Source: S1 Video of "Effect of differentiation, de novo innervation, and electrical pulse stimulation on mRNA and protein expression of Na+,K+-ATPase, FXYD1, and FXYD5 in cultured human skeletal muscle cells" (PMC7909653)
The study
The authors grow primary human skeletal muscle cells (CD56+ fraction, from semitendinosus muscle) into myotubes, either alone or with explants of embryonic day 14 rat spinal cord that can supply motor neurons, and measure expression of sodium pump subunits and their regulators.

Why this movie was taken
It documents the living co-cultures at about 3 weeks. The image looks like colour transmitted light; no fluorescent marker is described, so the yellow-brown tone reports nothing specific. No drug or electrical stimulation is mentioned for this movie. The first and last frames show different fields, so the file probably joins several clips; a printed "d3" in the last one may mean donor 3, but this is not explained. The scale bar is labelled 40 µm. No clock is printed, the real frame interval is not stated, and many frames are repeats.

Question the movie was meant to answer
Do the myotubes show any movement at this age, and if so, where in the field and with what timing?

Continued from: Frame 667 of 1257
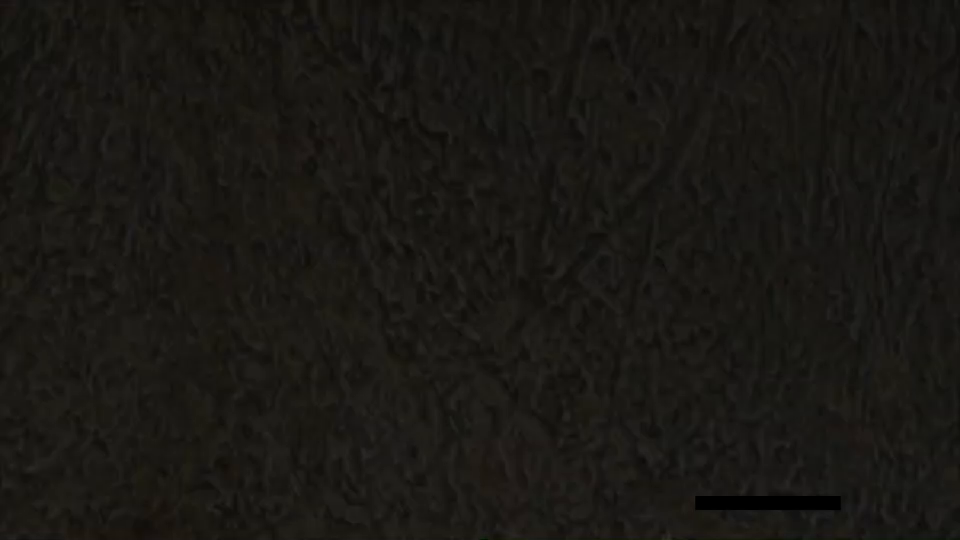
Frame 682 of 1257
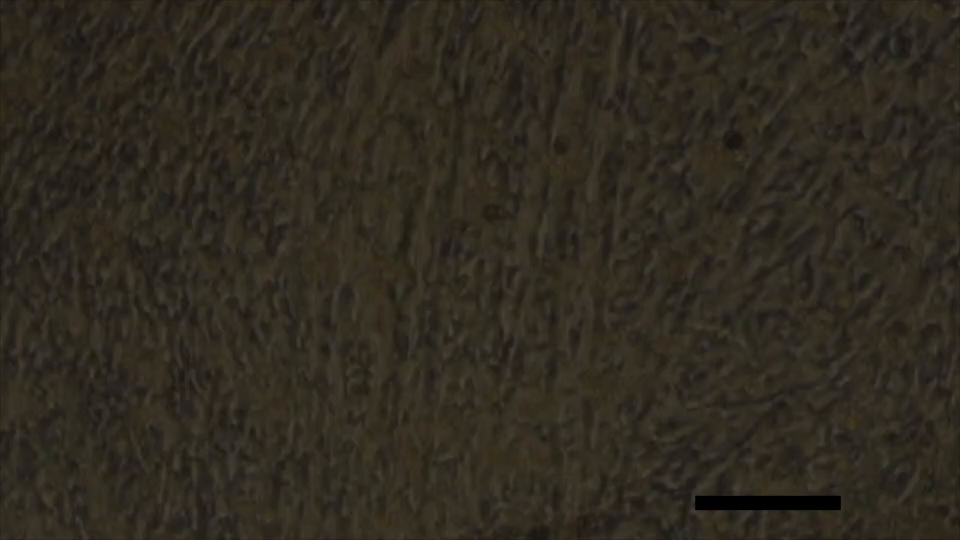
A third part of the co-culture, or a third culture, now comes into view, so this begins a new sample and says nothing about how the second one continued. Long, roughly parallel strands, probably myotubes, run through the middle of a crowded layer. Shorter cells lie obliquely on one flank, and on the other, elongated cells splay away at an angle. Myoblasts tend to align with their neighbours before fusing, which would produce such domains. If the central strands shorten, they should pull mainly along their own length, with the oblique flanks resisting or being dragged.

The few dark round bodies, which are perhaps debris or dying cells, keep their places beside the same strands as the image brightens. No pull is visible yet, but this readable stretch is too brief to call the myotubes quiescent. Neither axons nor the explant can be identified, so innervation here remains unproven.

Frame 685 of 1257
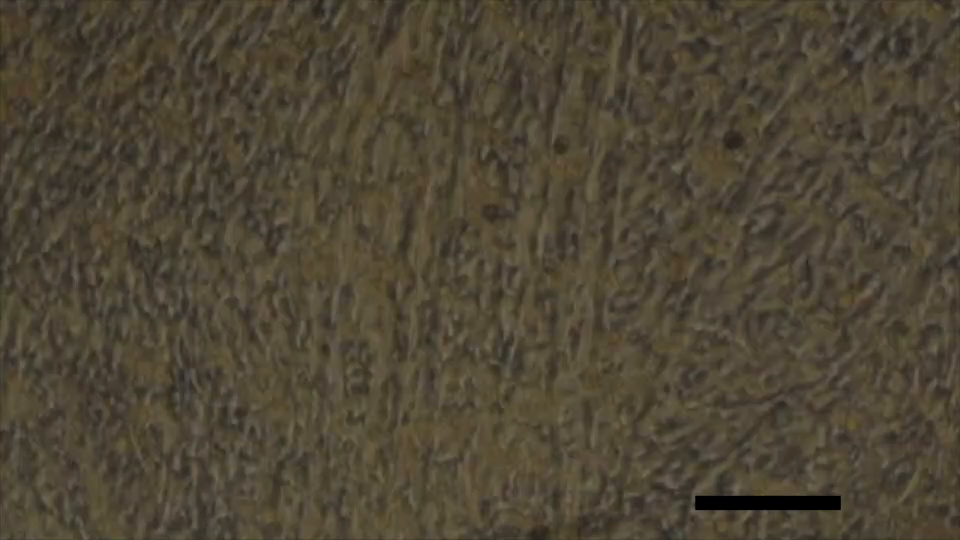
The myotubes of this third field show no resolvable contraction in this very short interval. The central parallel strands, the paired round bodies lying among them and the dark bodies farther along the same strands keep their places to within about a micrometre. The small texture differences between them share no direction. A shortening myotube should instead draw neighbouring structures along its axis, as happened in the first field. The layer is only brightening through an editing fade, and compression at low light could hide slighter movement.

The cells are probably carrying little changing tension at this moment, but three video frames, some perhaps repeats, cannot separate a pause between bursts from missing motor input or immature, poorly excitable myotubes. These positions give a provisional baseline for judging any later pull, especially whether the oblique flanks are dragged along with the central strands.

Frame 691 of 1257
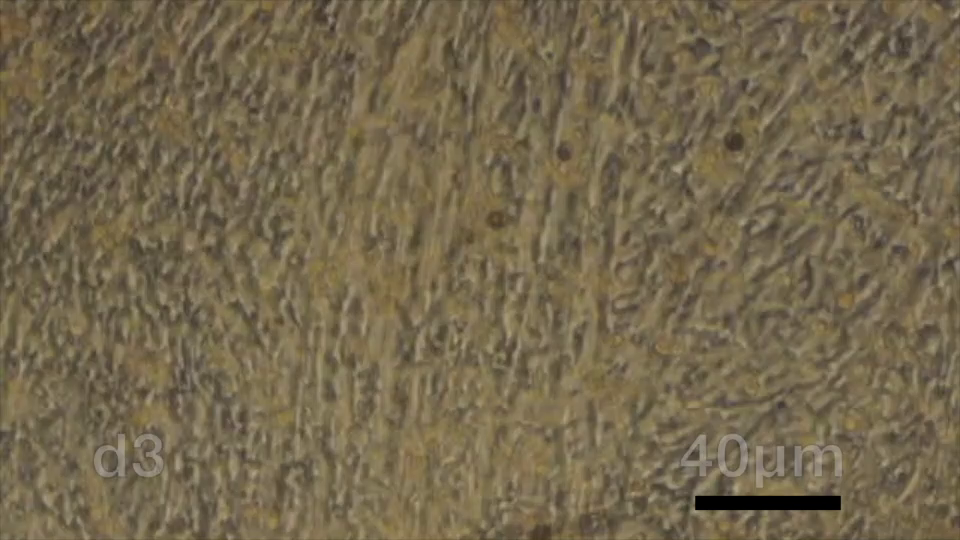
The myotubes of this third field now contract. The two dark bodies lying on the central strands hold still at first, then within about three frames move roughly 2.5 µm, mostly along the strands, toward another dark body at the field edge. The strands beside them, away from the splayed cells, shift further, by about 5 µm. The body at the field edge moves less and partly the opposite way along the strands, so the tissue between is shortening, probably as calcium is released and cross-bridges pull. The dark body among the splayed cells on one flank shifts only about 0.5 µm. This uneven movement argues against stage drift.

Strand texture in the middle also rearranges, and the paired round bodies can no longer be followed, probably because cells there move farther or tilt out of focus.

The splayed flank is hardly dragged, so it seems weakly coupled or firmly anchored. The bodies remain displaced, so recoil is still needed to confirm a twitch; the trigger, motor neuron or intrinsic, is unknown.

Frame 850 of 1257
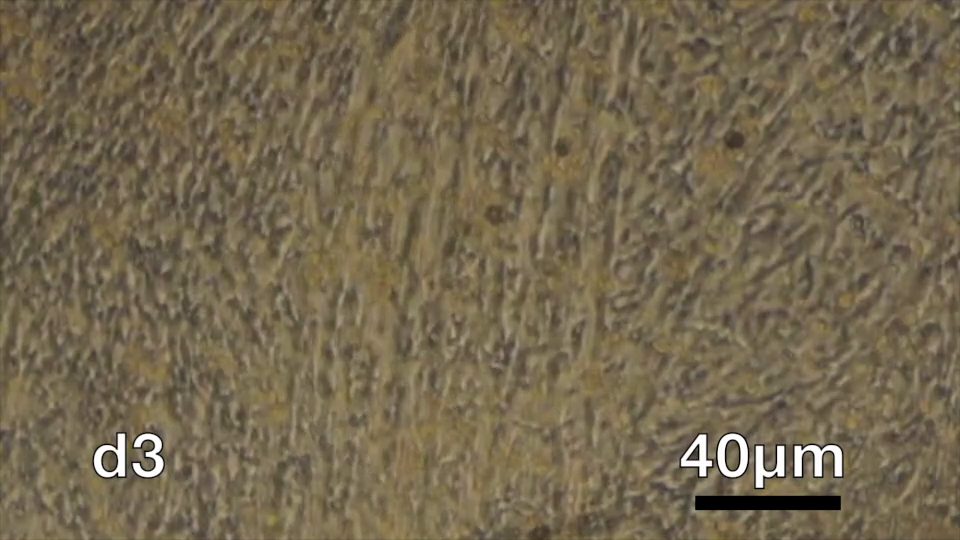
The myotubes of this third field twitch again and again. The first pull recoils within a few sampled frames, confirming it as a twitch. About nine more follow, each moving the central strands about 5–6 µm and the two dark bodies on them about 2–3 µm toward the body at the field edge. Between most pulls the strands return nearly to the same resting place. Two pulls are held near their peak before relaxing, while a later series follows so closely that recoil is sometimes incomplete. By this frame the central strands have almost finished relaxing.

Closely spaced calcium releases would keep cross-bridges attached during the held pulls, and SERCA uptake with elastic recoil would restore length in the gaps.

The splayed flank behaves differently. In most pulls its dark body moves by only about 0.5 µm, as if dragged, but in about three episodes it shifts nearly 2 µm obliquely. The central pulls are little larger on those occasions, so the flank probably contains its own myotubes, recruited only at times. My view of it as weakly coupled or firmly anchored was therefore incomplete. Separate motor axons could set the two groups going, but independent intrinsic activity remains possible, and sampling may hide further twitches.

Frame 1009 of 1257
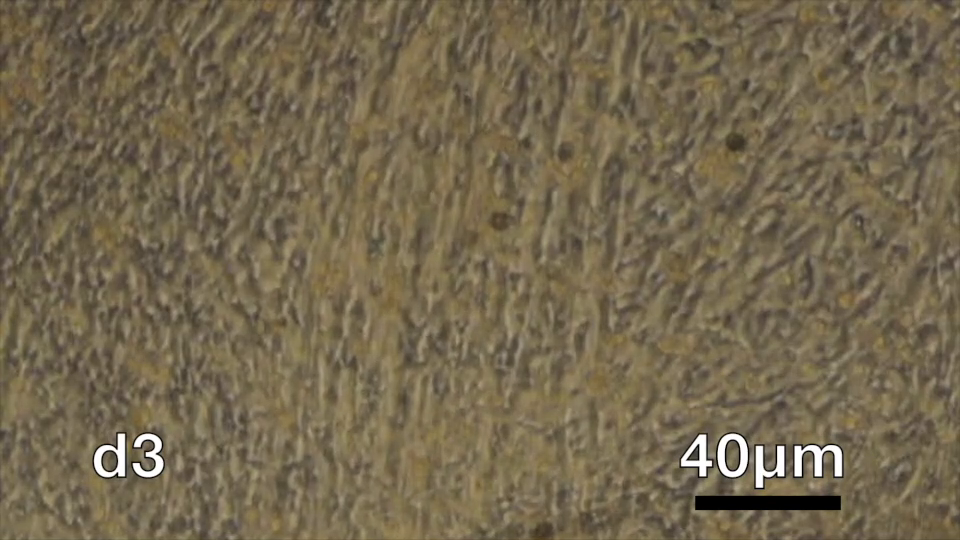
The myotubes of this third field make at least five more separate twitches and then a longer, held contraction. Each twitch pulls the central strands about 5 µm, and the dark bodies on them about 2 µm, toward the body at the field edge, then lets them slide back almost fully. Near the end, the strands are pulled out about 6 µm and stay there with only partial relaxations, and they are still displaced in this frame. This pattern fits single calcium releases that SERCA clears, followed by a run of releases close enough to fuse.

The separate twitches reach similar amplitudes and return to nearly the same place, so the resting position is well defined and little tension is left between them. The body at the field edge moves less and partly the opposite way along the strands, as expected if the tissue between is shortening.

The splayed flank joins one of the twitches and the start of the held contraction, moving about 1.5–2 µm, and otherwise shifts only about 0.5 µm. It is already relaxing here while the central strands remain shortened, which supports a second group of myotubes with its own timing. Burst firing of motor neurons would explain both the single twitches and the held one, but intrinsic activity is not excluded.

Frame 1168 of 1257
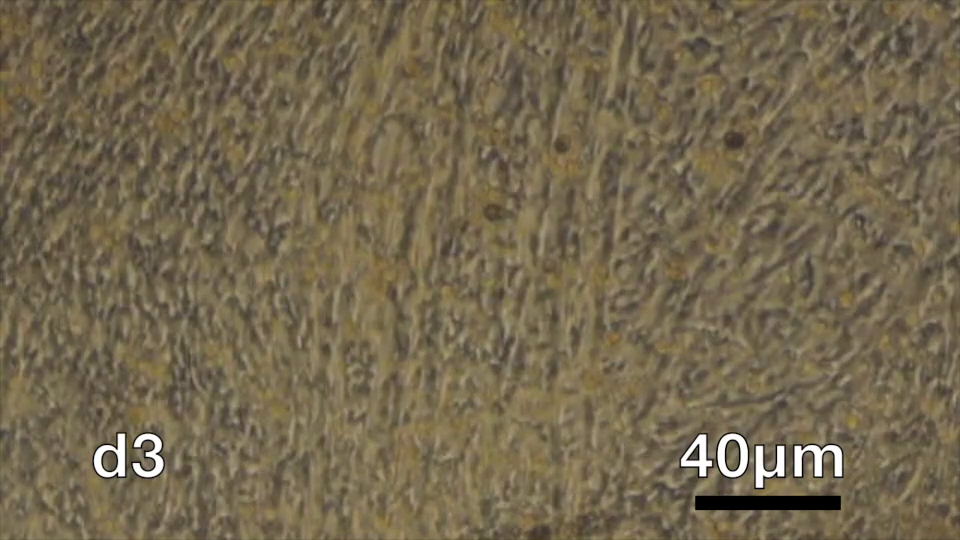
The myotubes of this third field relax from the held contraction, twitch repeatedly and then come to rest. The central strands first slide back, away from the body at the field edge. About seven pulls of 5–6 µm follow in the first three quarters of the interval. Some come before the previous one has fully recoiled, and one is held near its peak. A much weaker pull lies among them. The last is followed by the longest quiet stretch so far in this field, and in this frame the dark bodies lie at their resting places, so the layer is relaxed.

The arched outline among the central strands sharpens when the strands relax and blurs when they shorten, so it probably marks cells that tilt or bunch during each pull.

The splayed flank joins most of these pulls with shifts of about 1.5–2 µm, more often than before, but hardly moves in at least one of them. If it were only dragged, it should follow every central pull of that size, so a second, partly independent group of myotubes is likelier. Motor neurons that sometimes fire together would explain the changing overlap. Intrinsic excitability in both groups could too. Low cytosolic calcium probably accounts for the final rest, though nothing here measures it.

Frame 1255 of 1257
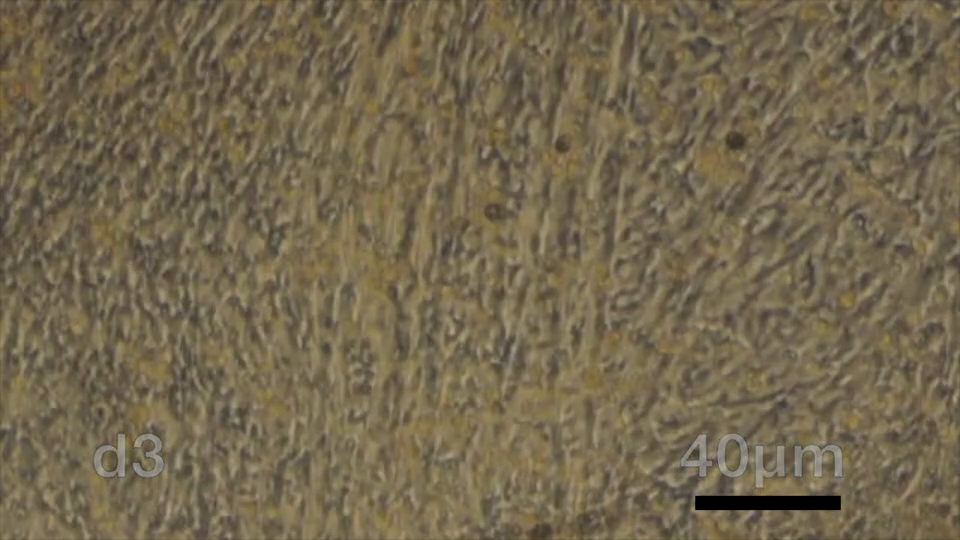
The central myotubes of this third field make three more twitches and then rest, after which the splayed flank twitches by itself. The first two central pulls are separated by a near-complete recoil, and the third follows before the second has fully relaxed. Each moves the central strands about 5 µm and their two dark bodies about 2 µm toward the body at the field edge. The strands then settle and stay still. The flank joins the first of these pulls, moving nearly 2 µm, but shifts only about 0.5 µm in the other two. Late in the interval it moves about 1.5 µm while the central strands move no more than about 0.3 µm, and it is still recovering in this frame.

A flank that moves without the centre cannot be merely dragged by it, so at least two groups of myotubes are excited here with separate timing. In such co-cultures, groups contracting simultaneously at their own frequency are called contracting units [PMC6151842]. Brief calcium rises, cross-bridge pulls and SERCA-driven relaxation would explain each twitch.

Across the movie, pulls are strongest in the first field, frequent in the third, and weak but repeated in the second. Separate motor axons would explain the independent groups, but intrinsic myotube excitability remains possible, because neither axons nor a blockade test is shown.

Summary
In these co-cultures, human myoblasts fuse into myotubes that rat spinal motor neurons can innervate. From other work, acetylcholine excites the myotube, calcium leaves the sarcoplasmic reticulum and cross-bridges shorten the cell. SERCA and elastic attachments then restore rest, while the Na+,K+-ATPase maintains the ion gradients.

The movie joins three fields, d1 to d3, perhaps three donors, and all three contract. In the first, the lowest strands twitched alone around frame 49. Most of the layer then pulled twice (around 64–67 and 76–79), rested, pulled twice more (around 172 and 187) and recoiled by 238. In the second (about 262–667), cells in the dense zone and converging strands were tugged weakly, about 18 times, then fell quiet after about frame 610. In the third (about 679–1255), the central strands pulled at least 25 times between 691 and 1207, mostly returning to nearly the same resting place, and the splayed flank moved strongly in only some of those pulls and once alone.

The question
Yes, the myotubes move. In the first field the pulls run along the strands, about 7–10 µm in the lower strands and 3–4 µm in the swirled region, while the upper edge of the aligned side barely moves. They come as two pairs with a pause between, after one local twitch of 3–5 µm. In the second field the tugs are about 0.5–1.5 µm, confined to the dense zone and converging strands; the parallel flank is still. In the third field the central strands move about 5–6 µm per pull, at irregular spacings of 9–54 file frames (median about 21), with two clearly held contractions around 769–781 and 985–1009. The splayed flank moves about 1.5–2 µm in roughly ten of these episodes. Real intervals and frequency cannot be measured, because frames repeat and no clock is given. The movie does not show what triggered the movement. In this type of co-culture, blockers of the muscle acetylcholine receptor stop contraction [PMC6151842], which favours motor neurons.

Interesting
1. Separate groups of myotubes contract with separate timing in one field. In the third, the flank shifted about 0.5 µm or less in many central pulls and 1.5–2 µm in others of similar size, and moved alone around frame 1246. In the second, different tugs moved different bands of cells. Such groups fit the contracting units described in these co-cultures [PMC6151842]. Separate motor axons or independent intrinsic activity could drive them. Confidence is high in the separate timing, low in its cause. Calcium imaging before and after a nicotinic receptor blocker such as tubocurarine would help separate the two.

2. Both broad first-field episodes were paired pulls, each with about 85–90% recovery or more before the second, and the lowest strands stirred alone at frames 49 and 169, the latter just before the second pair. One bundle may be recruited at a lower threshold or receive its own input. Confidence is moderate in the pattern, low in the cause. Motor neuron recordings with calcium imaging on a longer timed recording would test it.

3. The third field's central strands mixed brief twitches with held, rippled contractions. Closely spaced action potentials that partly fuse would explain the held ones, as would slower calcium reuptake. Confidence is moderate, because repeated frames distort durations. Timed raw video with simultaneous calcium or membrane-potential imaging would distinguish them.

